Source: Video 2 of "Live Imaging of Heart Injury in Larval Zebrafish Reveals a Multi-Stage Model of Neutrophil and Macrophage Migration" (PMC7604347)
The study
The authors use a laser to injure the apex of the ventricle in anaesthetised zebrafish larvae at 3 days post fertilization, then use live imaging to study how neutrophils and macrophages respond. They compare this injury with tail fin transection.

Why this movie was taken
It accompanies the basic description of immune cells at the heart after laser injury. It is a real-time epifluorescence recording of a Tg(myl7:GFP;mpx:mCherry) larva. Green (myl7:GFP) reports heart muscle; red (mpx:mCherry) reports neutrophils. There is one view, with the heart beating normally and not computationally frozen. In this study, cells were counted as being on the heart when they moved in synchrony with the heartbeat. A printed label reads "2hpi" (2 hours post injury); it gives the stage and is not a running clock. The label is absent from the first frame. Many of the file's frames are repeats. Frame interval and scale bar are not given.

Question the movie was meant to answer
At this time after laser injury, where are neutrophils relative to the beating heart, and do any move together with it?

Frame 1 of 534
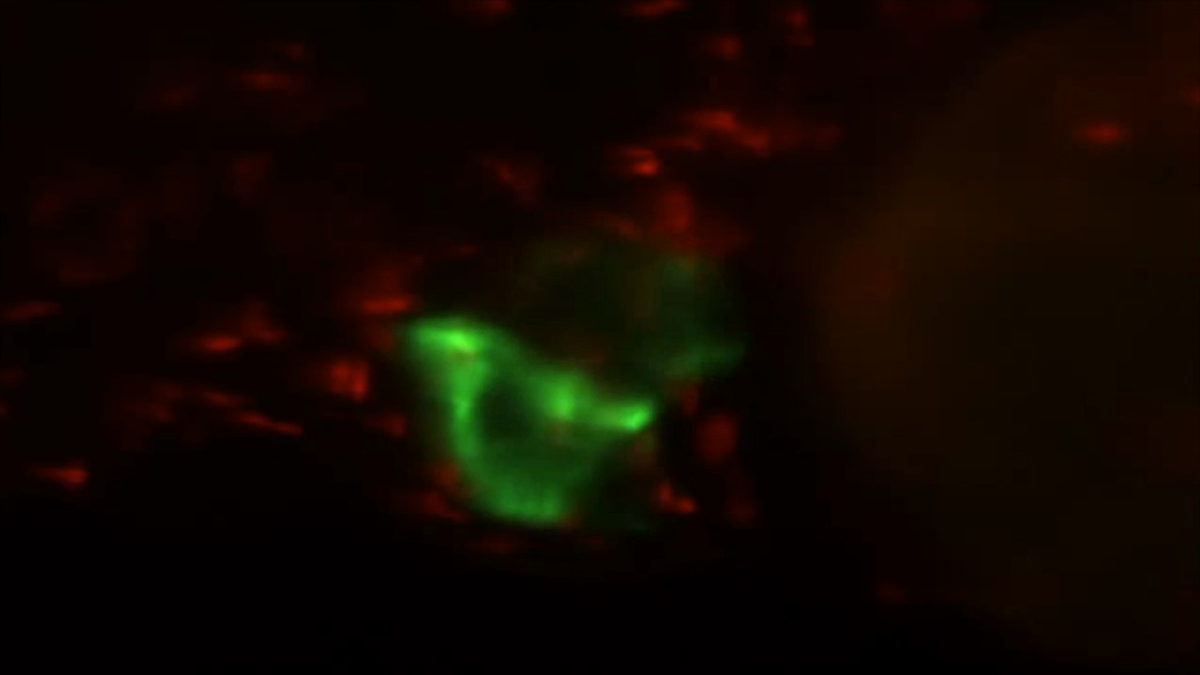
The larval heart is a two-chambered pump: blood enters the atrium, crosses the atrioventricular canal into the ventricle and leaves through the outflow tract toward the head. Here myl7:GFP marks heart muscle, with the ventricle as a bright wall around a darker lumen and what is probably the atrium as a fainter chamber, deeper and nearer the autofluorescent yolk. The ventricle's narrow upper corner is probably its outflow end. The apex, the laser target, probably lies at its ventral, yolk-facing corner, below the atrioventricular canal. There the bright wall is interrupted and only a faint outline remains, whereas an uninjured heart from the same study has a continuous muscular lobe. That suggests GFP loss at the wound, although tilt or focus could contribute.

The mpx:mCherry neutrophils are motile innate immune cells. In other wounds, damage signals such as hydrogen peroxide and chemokines draw them through tissue within minutes to hours. The experiment asks whether they reach the injured muscle and attach.

At this stage, given as 2 hours after injury, many neutrophils lie in the head and tissue around the heart, and several sit close to the ventricle's ventral edge and between the heart and yolk. That fits recruitment, but without an uninjured larva it could partly reflect resident cells. Widefield imaging also overlays different depths, so a cell beside the muscle may be in the pericardial wall or overlying skin. Only motion in step with the beat can separate these, and one frame cannot show it, nor the phase of the beat.

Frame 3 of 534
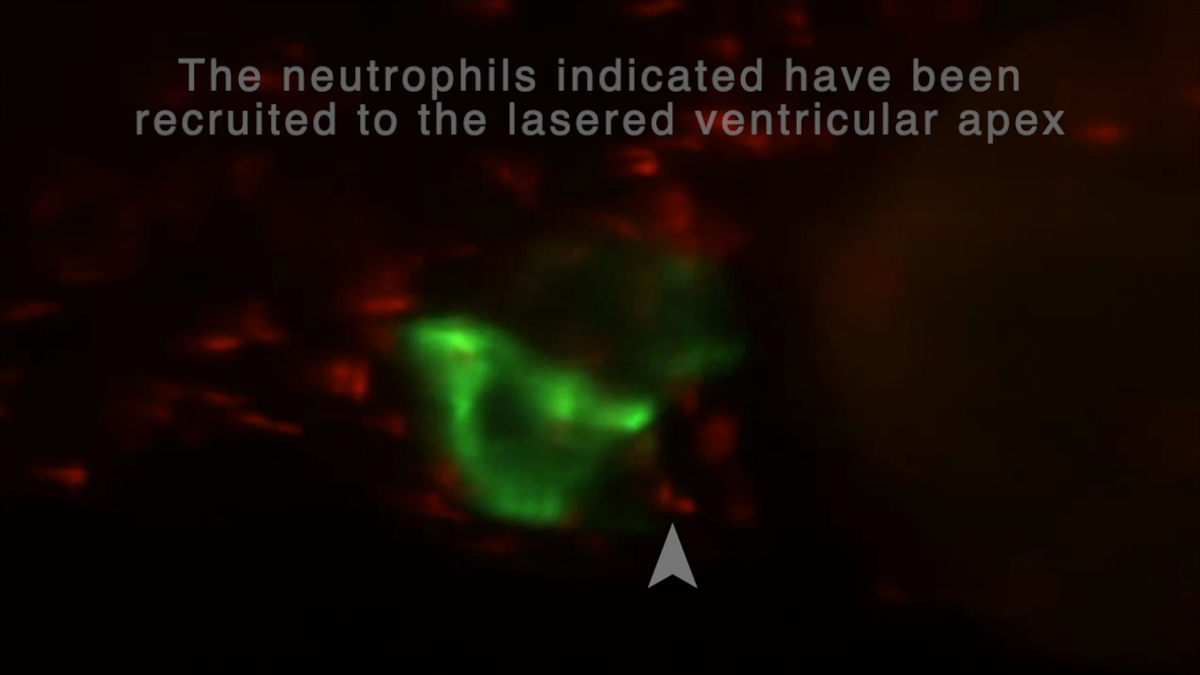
The heart and neutrophils did not visibly change: the ventricular wall and every neutrophil hold the same position. At a larval heart rate of roughly two to three beats per second, this most likely means a held image rather than a stopped heart, so attachment remains untested.

The authors' arrowhead now identifies a small cluster of mpx:mCherry neutrophils at the ventricle's ventral, yolk-facing corner as recruited to the lasered apex. The cluster sits at the outer edge of the faint apical outline, where the myl7:GFP wall is interrupted. Laser-killed cardiomyocytes would lose their GFP and release damage signals that attract neutrophils, so the dim stretch is probably the wound, although muscle out of focus would look similar.

Recruitment is the authors' reading; these frames show only proximity. If the cells are attached, they should move with this wall once it beats.

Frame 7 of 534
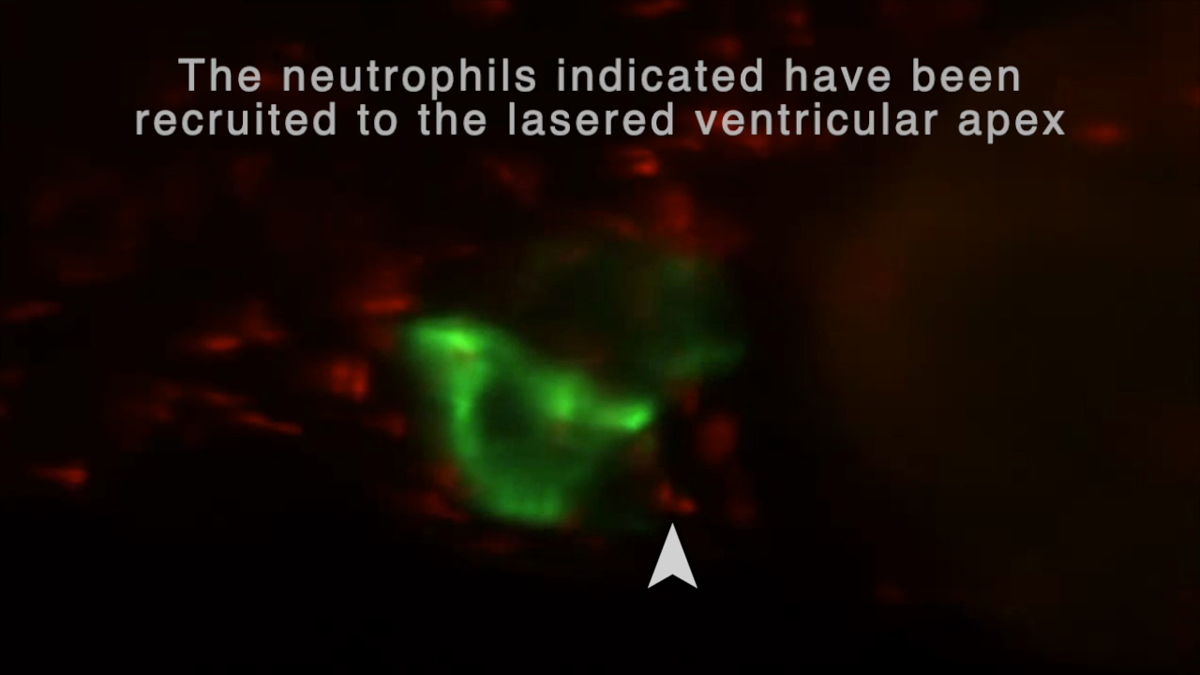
The heart and its neutrophils did not visibly change: the ventricular wall, the fainter probable atrium and each mpx:mCherry neutrophil, including the indicated cluster at the apex, keep the same shape and place. Only the authors' annotation grew brighter.

A beating ventricle shortens and relaxes its whole wall within a fraction of a second, and even cells outside the heart are usually nudged by it. Complete stillness of muscle and neighbours together therefore supports a held image, as I suggested before, and says nothing about heart rate or rhythm. Neutrophils crawl only micrometres per minute, so their lack of migration over so few frames is also uninformative.

Whether the apical cluster is attached to the injured muscle, or lies in the pericardial wall beside it, is still open until the wall moves.

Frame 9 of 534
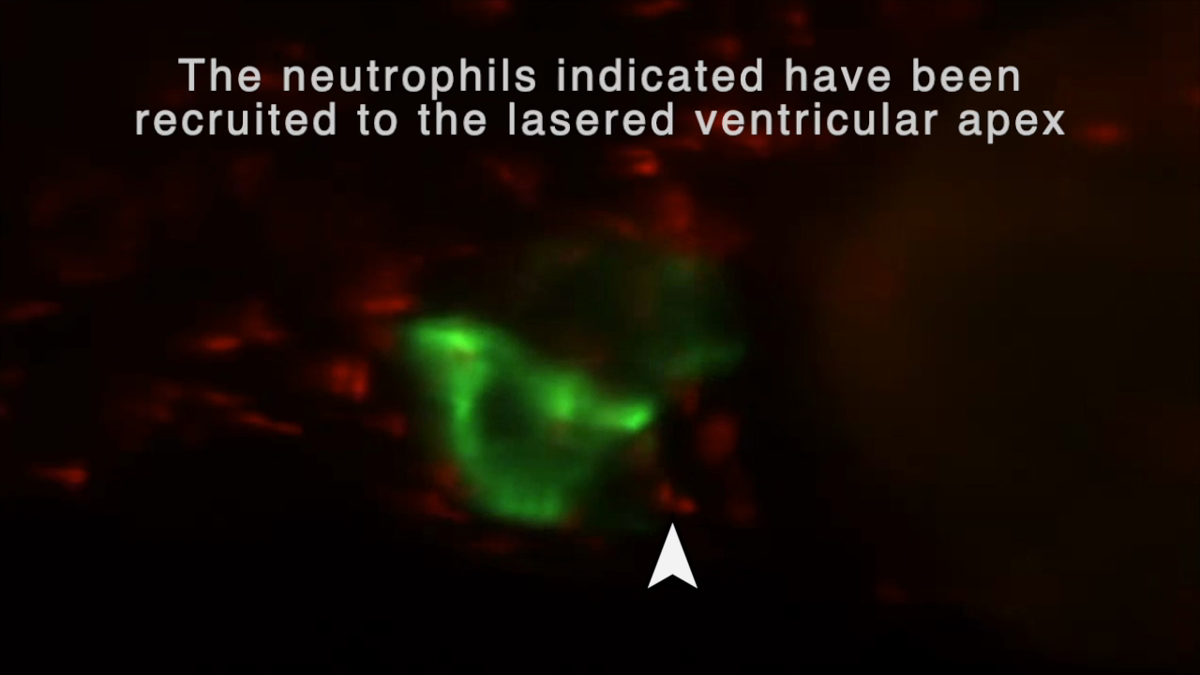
The heart and neutrophils again did not visibly change: the ventricular wall, the fainter probable atrium and the mpx:mCherry cluster at the apex all stay in place, so this is still most likely a held image. It adds no evidence about contraction, recruitment or attachment.

Once the ventricle beats, the size and timing of the cluster's movement will matter more than movement alone. Neutrophils gripping the injured muscle should follow the adjacent wall, inward as it contracts and outward as it refills, over a similar distance. Cells in the pericardial wall or overlying skin would probably be tugged less, or not at all. Because the myl7:GFP wall is dim beside the cluster, its motion may have to be judged against the nearest bright muscle.

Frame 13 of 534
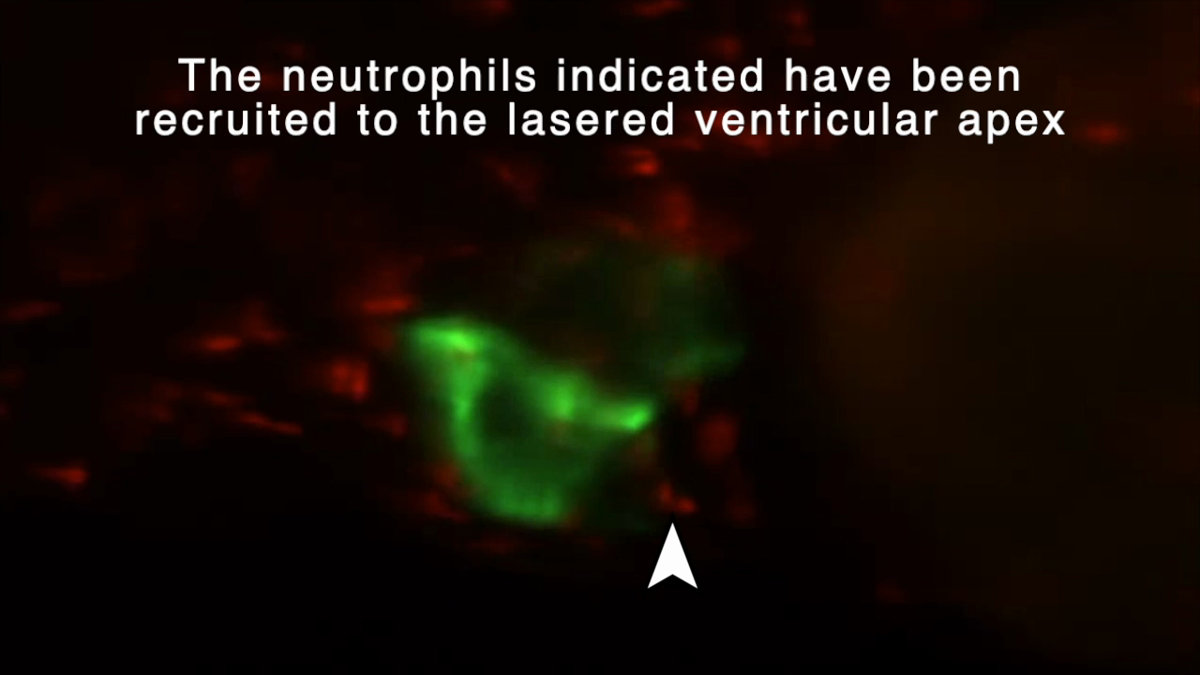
The heart and its neutrophils did not visibly change: the ventricular wall, the fainter probable atrium and every mpx:mCherry cell, including the indicated apical cluster, keep the same outline and position in each frame of this interval. The ventricle has now shown no phase of contraction or filling since the first frame, so these frames amount to a single snapshot of one unknown moment in the beat, still most likely a held image.

The snapshot supports only a statement about place: a few neutrophils lie beside the dim stretch of myl7:GFP wall at the apex, while many more lie elsewhere around the heart and in the head. It cannot tell whether the apical cells are attached to the muscle, or whether they arrived because of the injury.

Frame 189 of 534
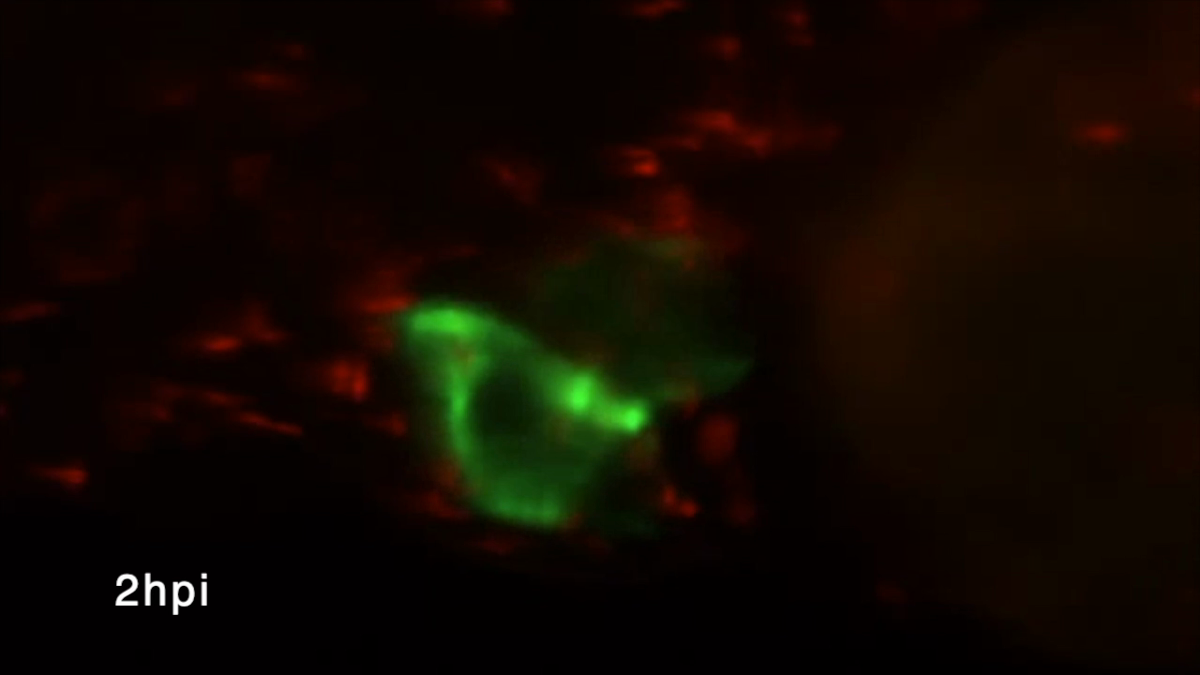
The heart is beating, about five times in this interval after the image is released, which confirms that the earlier stillness was a held image. Over a cycle the ventricle's probable outflow corner swings up and back, the wall and lumen change shape, and the fainter probable atrium shifts too. The stretched shape, with the corner raised, is probably the filled ventricle, and the shorter one contraction. Laser injury has therefore not abolished pumping, although its strength cannot be judged without an uninjured heart.

The mpx:mCherry cluster at the apex moves with the beat. It shifts outward as the ventricle fills and back toward the heart by the end of contraction, by roughly a quarter of the outflow corner's swing. That meets the authors' sign of a cell on the heart, so the cluster is probably attached to the injured apex, although pericardial tissue tugged by the heart could move similarly. The neutrophil beside the outflow corner and the round one toward the yolk stay almost still, so whole-larva movement cannot explain the cluster's motion; those cells are probably in surrounding tissue. No new recruitment to the heart is visible over these beats, a span probably too short to show crawling.

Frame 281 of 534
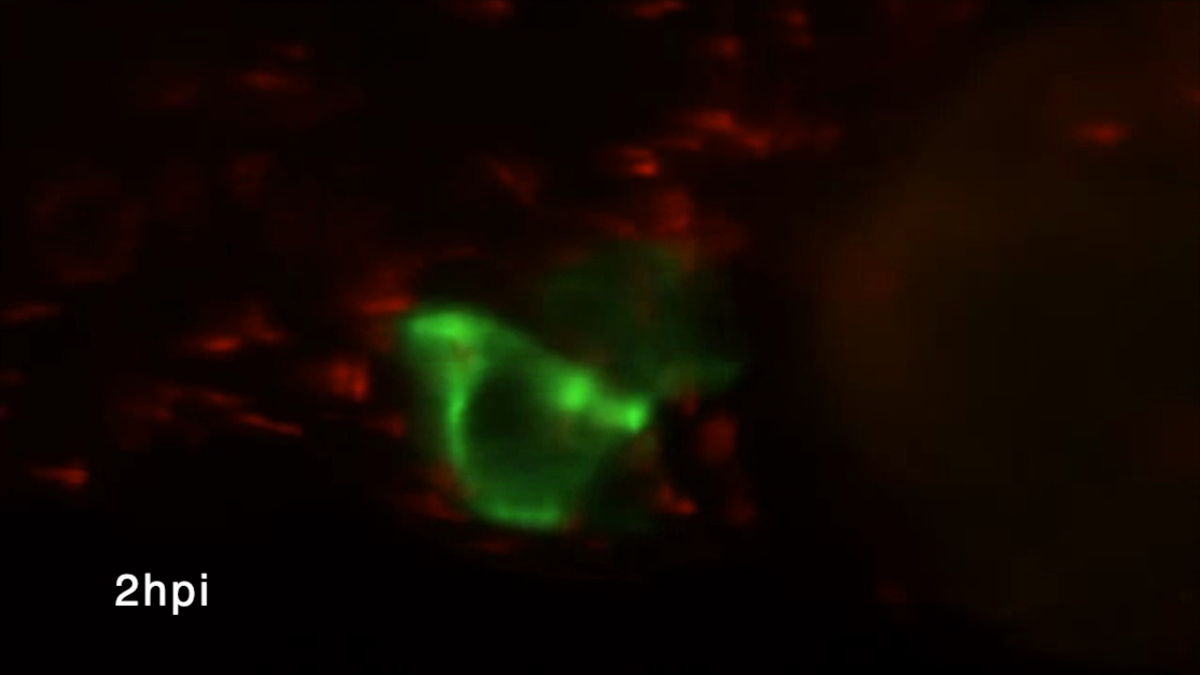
The heart is still pumping in the same pattern, and its two chambers alternate. As the ventricle contracts, its lumen narrows and its ventral wall rises while the faint chamber is wide. That chamber then shrinks and its myl7:GFP looks denser as the ventricular lumen widens and its wall thins. This exchange strengthens the identification of the faint chamber as the atrium, and it fits blood being pushed through the atrioventricular canal, although blood itself is unlabelled. Coordination between the chambers evidently survives the apical injury.

The mpx:mCherry cluster at the apex keeps its small excursion in every beat, about seven here. Its travel is a little over half that of the bright ventral wall, and it follows with a delay: the cells are still outward as contraction begins and still inward as refilling begins. The match in rhythm supports attachment, and the delay would fit a damaged apex dragged along by neighbouring muscle rather than contracting itself, though only four or five distinct images per beat make the delay approximate. The rounder neutrophil toward the yolk and those around the outflow corner barely move, and there is no visible arrival at or departure from the heart.

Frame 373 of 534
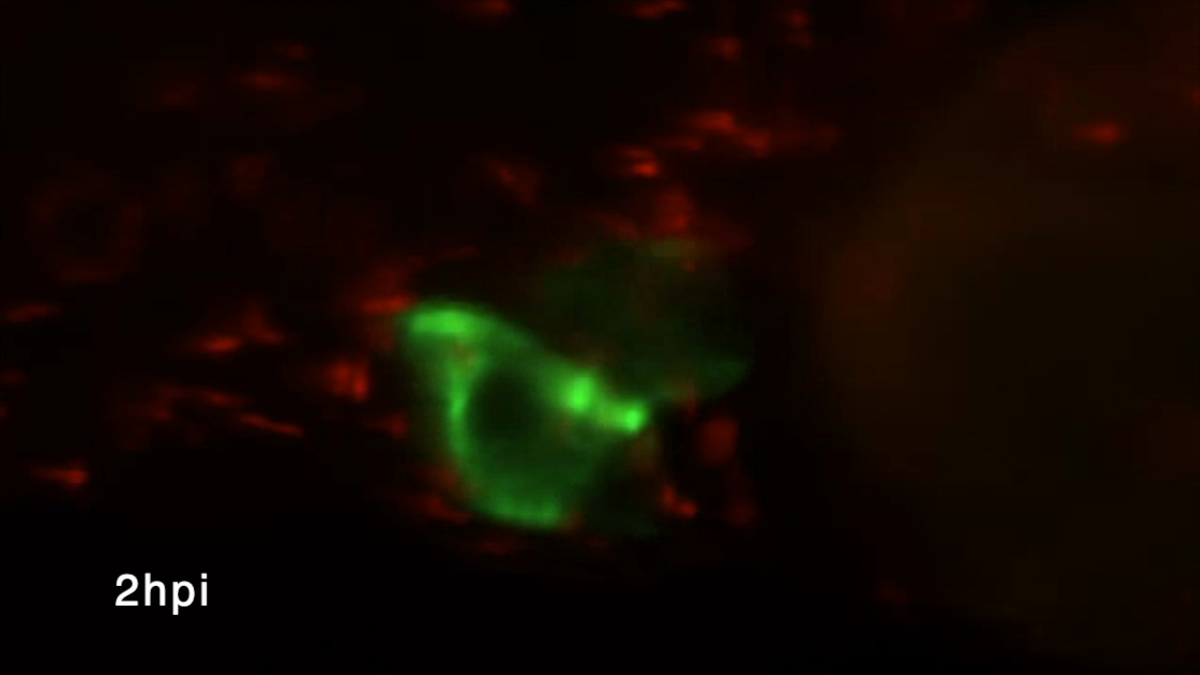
The ventricle and atrium keep up the same alternating beat for about seven more cycles, so the injured heart sustains coordinated pumping with no visible failure or dilation. As the ventricle empties, its lumen narrows, its outflow corner drops and the atrium stays broad and faint. The atrium then draws in and its myl7:GFP condenses while the ventricle begins to refill. The apical stretch of dim wall has neither regained nor visibly lost signal.

The mpx:mCherry cluster still swings outward with filling and back with contraction, over the same small distance as before, and its two bright parts move together as one unit. Cells crawling on their own would wander or separate instead of returning to the same place each beat, so the movement is passive and the neutrophils are probably held to tissue that the heart moves. The rounder neutrophil toward the yolk remains steady by comparison. Whether the cells grip dead muscle, surviving muscle or the adjoining pericardium cannot be told in this view.

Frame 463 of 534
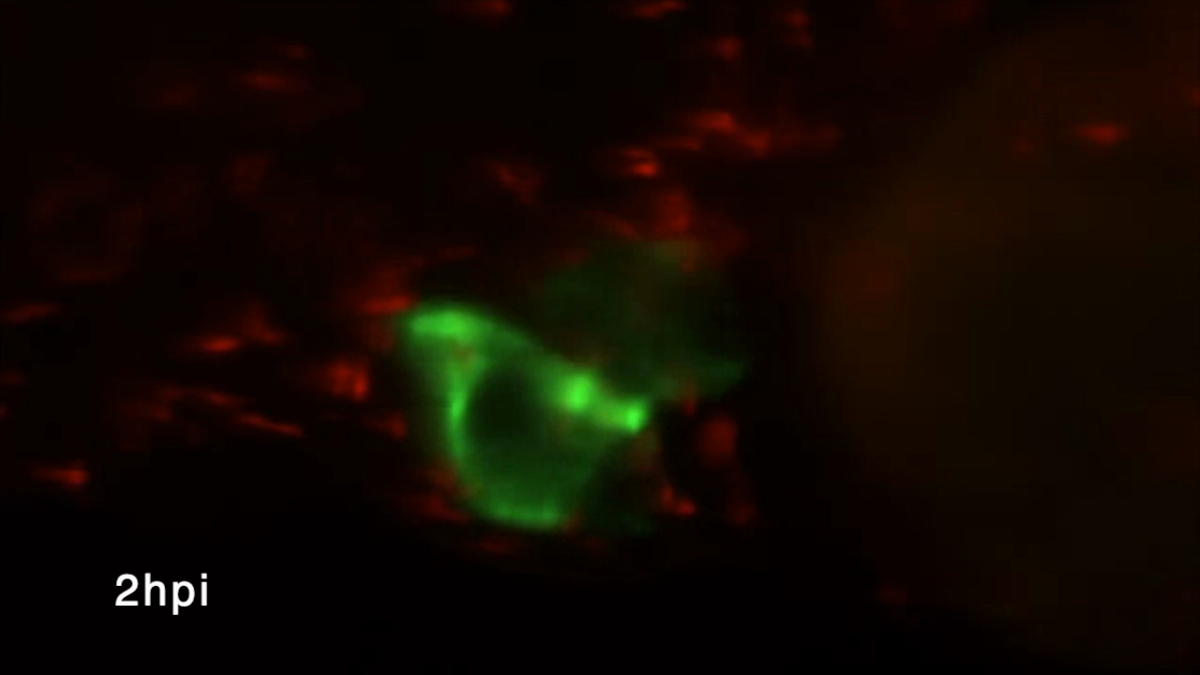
The injured heart keeps the same alternating beat and returns to the same filled shape about seven cycles later, so its pumping is stable so far. Within a beat the ventricle's outflow corner drops and its lumen narrows while the atrium is broad; the atrium's myl7:GFP then condenses at its yolk-facing side as the ventricle refills, which fits the atrium topping up the ventricle before its next contraction. The dim apical wall is unchanged, and muscle repair would not be expected to show on this timescale.

The mpx:mCherry cluster beside the apex keeps moving in time with the ventricle, with no loss of amplitude, so its hold on the moving tissue is stable over these beats. The rounder neutrophil toward the yolk and the cells just beneath the ventral edge show little or no such movement while the wall beside them travels further than the cluster does. Those ventral cells are therefore probably in the pericardial wall or skin. The contrast makes general tugging of the tissue around the heart a weaker explanation for the apical cluster, although it does not exclude a local pericardial contact.

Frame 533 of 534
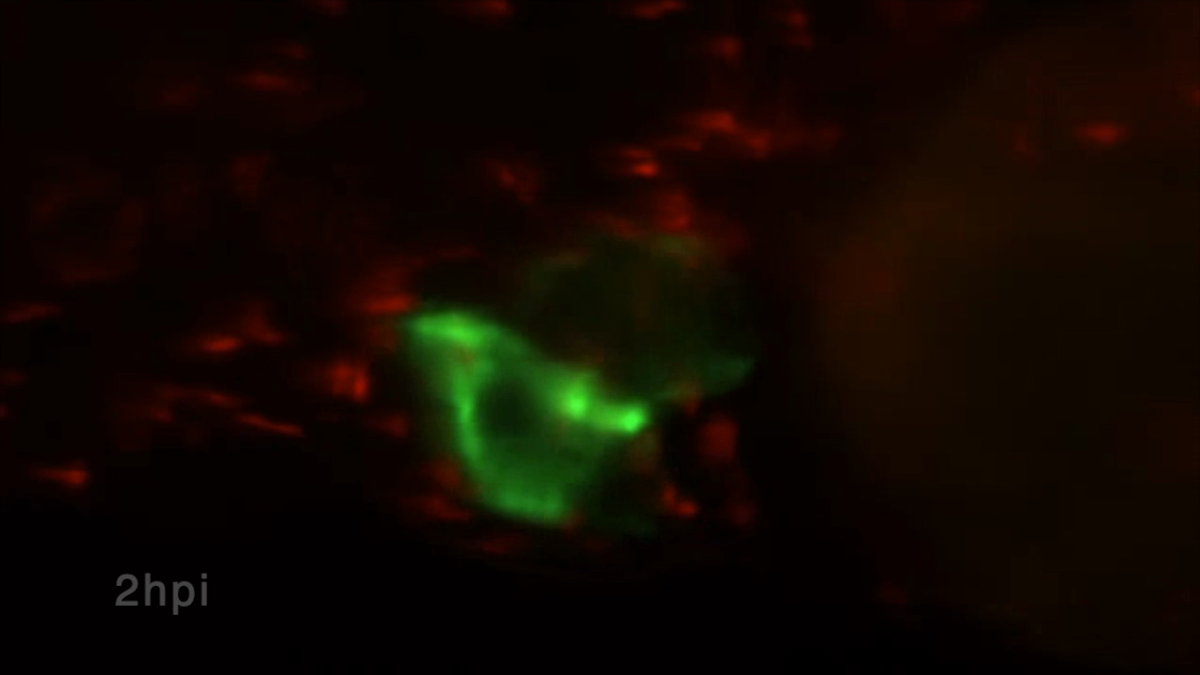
The injured heart finishes the recording still pumping in the same alternating cycle, ending as the ventricle begins another contraction. Over the last beat the ventricle's outflow corner drops and its lumen narrows while the atrium is wide. The atrium then draws in on its yolk-facing side as the ventricle refills and the corner rises, after which the corner starts down again and the atrium widens. Enough muscle therefore survives to conduct and contract in sequence, although output was not measured.

The mpx:mCherry cluster at the apex follows this cycle: it lies toward the heart at the end of contraction and in early refilling, then moves outward as the ventricle fills and stays there as the next contraction starts. The rounder neutrophil toward the yolk and the cell beside the outflow corner hardly move. A neutrophil also edges into view in the head, far from the wound. At this stage, then, the few neutrophils beside the presumed wound move with the heart, probably because they are attached to its damaged apex, while most of those nearby are probably in the pericardial wall or skin. Whether injury drew them there needs earlier time points and uninjured larvae.

